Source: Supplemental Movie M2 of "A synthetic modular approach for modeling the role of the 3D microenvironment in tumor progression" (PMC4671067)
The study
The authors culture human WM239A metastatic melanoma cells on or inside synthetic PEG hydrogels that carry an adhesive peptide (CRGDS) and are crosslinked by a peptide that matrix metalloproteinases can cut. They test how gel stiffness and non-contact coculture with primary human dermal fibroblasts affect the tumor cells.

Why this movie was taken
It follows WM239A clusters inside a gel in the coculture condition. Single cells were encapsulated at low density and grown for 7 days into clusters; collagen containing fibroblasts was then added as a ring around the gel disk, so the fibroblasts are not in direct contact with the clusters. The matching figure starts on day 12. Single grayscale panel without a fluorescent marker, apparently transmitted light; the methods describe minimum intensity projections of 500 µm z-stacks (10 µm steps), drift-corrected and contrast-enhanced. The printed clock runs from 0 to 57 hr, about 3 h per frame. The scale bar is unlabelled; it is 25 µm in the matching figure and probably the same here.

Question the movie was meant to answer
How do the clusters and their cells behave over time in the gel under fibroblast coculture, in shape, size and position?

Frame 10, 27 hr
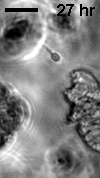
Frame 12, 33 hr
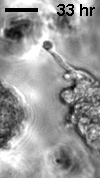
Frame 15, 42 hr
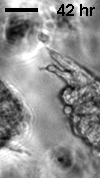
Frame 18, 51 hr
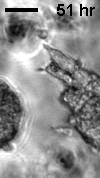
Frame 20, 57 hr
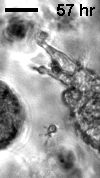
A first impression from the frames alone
Both escapees have a similar, unusually small volume, suggesting motile fragments rather than whole cells. Seen: the first escapee is an oval about 6 by 8 µm, then a sphere about 7 µm across. The second is a teardrop about 16 µm long and 5 µm wide, then a body about 6-7 µm across. If the bar is 25 µm and the bodies are roughly symmetric about their long axis, each is about 150-250 cubic micrometres in both shapes, so rounding alone explains the second's apparent shrinkage. The attached spindle (about 26 by 10 µm) is several times larger. Spheres about 5-6 µm across also sit on the colony at 33-39 hr and 42-45 hr. Known: tumour cells can shed motile cytoplasts without nuclei. Inference: a tight mesh might pinch off small motile pieces while whole cells stay attached. A dot-like centre in the first body at 27 hr could be a nucleus or an optical effect.

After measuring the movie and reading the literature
Two small cell-like bodies leave a melanoma cluster
Two bodies about 7 micrometres wide leave one melanoma cluster; they seem smaller than typical cells of this line, but the movie cannot show whether they are small whole cells or pieces without a nucleus.

Missing tests come first. Whether these bodies lack a nucleus needs a DNA label, and whether they are alive needs a viability reporter; this movie has neither. So "motile fragments" is untested, not supported.

What is seen is two bodies (2 of 2) leaving one cluster in one movie. The bar is 25 um and agrees with the calibration of M1, M4 and M5. The first body is 6.5-8.0 um in equivalent diameter in 12 of 12 frames, or 128-245 cubic um if symmetric. The second is a teardrop about 14-16 um long, then 7.6 and 6.9 um across. Rounding can explain that change. Similarity holds only within about two-fold: using the dark rim cuts volume sharply, and depth was sampled every 10 um.

Are they unusually small? Probably, but without a matched control. Single cells in M5 have median half-height widths of 7.6-8.1 um (n=27 and 25), which synthetic spheres place nearer 9-10 um in truth. That makes the escapees about 0.2-0.6 of a typical volume. Against this, the uncorrected first sizing made M5 cells look the same size. The reference cells were freshly suspended, fluorescent and without fibroblasts. Three of five hand-picked compact bodies in the monoculture movie M1 are also 6.5-7.5 um, so the size is not special to escape. The first reader's 5-6 um colony spheres could not be measured reliably.

The bodies behave like cells at first: the first moves 8.0 and 10.5 um in two 3 h intervals, with a front process, and the second puts out thin processes. From 45 hr the first is nearly still, which fits rounding or death. About 190 cubic um does not exclude a nucleus; an oval about 8 by 5 um in the following strand would fit inside if it is a nucleus (inference). The dark centre appears in 1 of 7 measured frames of the first body but in 2 of 2 round frames of the second, and decides nothing.

The paper reports single-cell migration and shows the first escape, not the second, in Fig 3f, with no size or nuclear test. The nearest opened paper on the fragment idea concerns neutrophil cytoplasts in lung capillaries. What is left as new is a size estimate of two bodies.

Judgement: small whole cells about 70%, anucleate fragments about 13%, dying cells about 12%, projection about 5%.

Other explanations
(1) Motile fragments without nuclei: about 13%. For: 2 of 2 bodies small and with processes. Against: nucleus untested; 150-250 um3 does not exclude one; no pinching neck resolved at 3 h per frame; the mesh idea is untested, with one gel formulation used for encapsulated cells.
(2) Dying, shrunken cells or apoptotic bodies: about 12%. For: A is round and nearly still from 45 hr (steps 0.2-1.4 um), and after 30 hr only one step exceeds 2.3 um (5.4 um, partly reversed); from 33 hr the following strand touches it, so later shifts could be pushing; a dark body of 7.7-7.9 um sits in the sprouts at 54-57 hr; inert-looking bodies of the same size occur in M1. Against: early directed movement, no fragmentation over 33 h. No caspase or live/dead reading.
(3) Size illusion from projection: about 5%. For: 10 um z-steps, minimum projection. Against: closed outlines and steady diameter in 12 of 12 frames of A.
Central dot: a dark centre inside a brighter ring is present in 1 of 7 measured frames of A (27 hr) and in 2 of 2 round frames of B (54 and 57 hr). In A it is transient, so more likely optical. In B it lasts, so it could be optics or a real internal structure. It does not decide between nucleus and no nucleus.

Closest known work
Nearest for the event: PMC4671067 (source, opened): reports it as single-cell migration. Left as new: only the size estimate of two bodies.
Nearest for the fragment reading: PMC13419584 (opened, passages; preprint): neutrophil cytoplasts without detectable nuclear signal are motile in lung capillaries. Same: confinement linked to motile anuclear bodies. Differs: neutrophils, in vivo, nuclear dye used. Left as new, if it were shown: a tumour cluster in a gel shedding such pieces; not shown here.
PMC6627020 (opened, passages): gives migrating cells as 8-15 um and the nucleus as an obstacle in pores; passages read do not report fragments.
Abstracts only: PMC4552846 (needle-cut anucleate Dictyostelium fragments bleb), PMC4651903 and PMC8253101 (rounded amoeboid melanoma cells), PMC7500557 (nucleus dispensable for some 1D and 2D migration).
No melanoma cluster shedding motile fragments in PEG gel was found; these searches match words in titles and abstracts only.

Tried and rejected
Measurements against "unusually small": uncorrected half-height sizing gave M5 medians of 7.3-7.9 um, the same as the escapees, and 19 of 24 objects in M4 frame 1 at 7.5 um or less. Synthetic spheres show such sizing usually reads low, so I did not treat this as a refutation, but the correction depends on an assumed blur. Gradient-edge sizing put 50-68% of M5 objects at 7.5 um or less; rejected because its pictures show contours on bright patches and hot pixels.
Automatic contour of B at 51 hr missed the tail; replaced by hand length and cross-profiles.
Colony bulge and sphere sizing: unreliable.
Frame-difference check: invalid, 8-bit wrap-around, not used; frames are visibly different.
Full separation: a faint bright link to the colony remains behind A at 24 hr; a tether too thin to see cannot be excluded later.

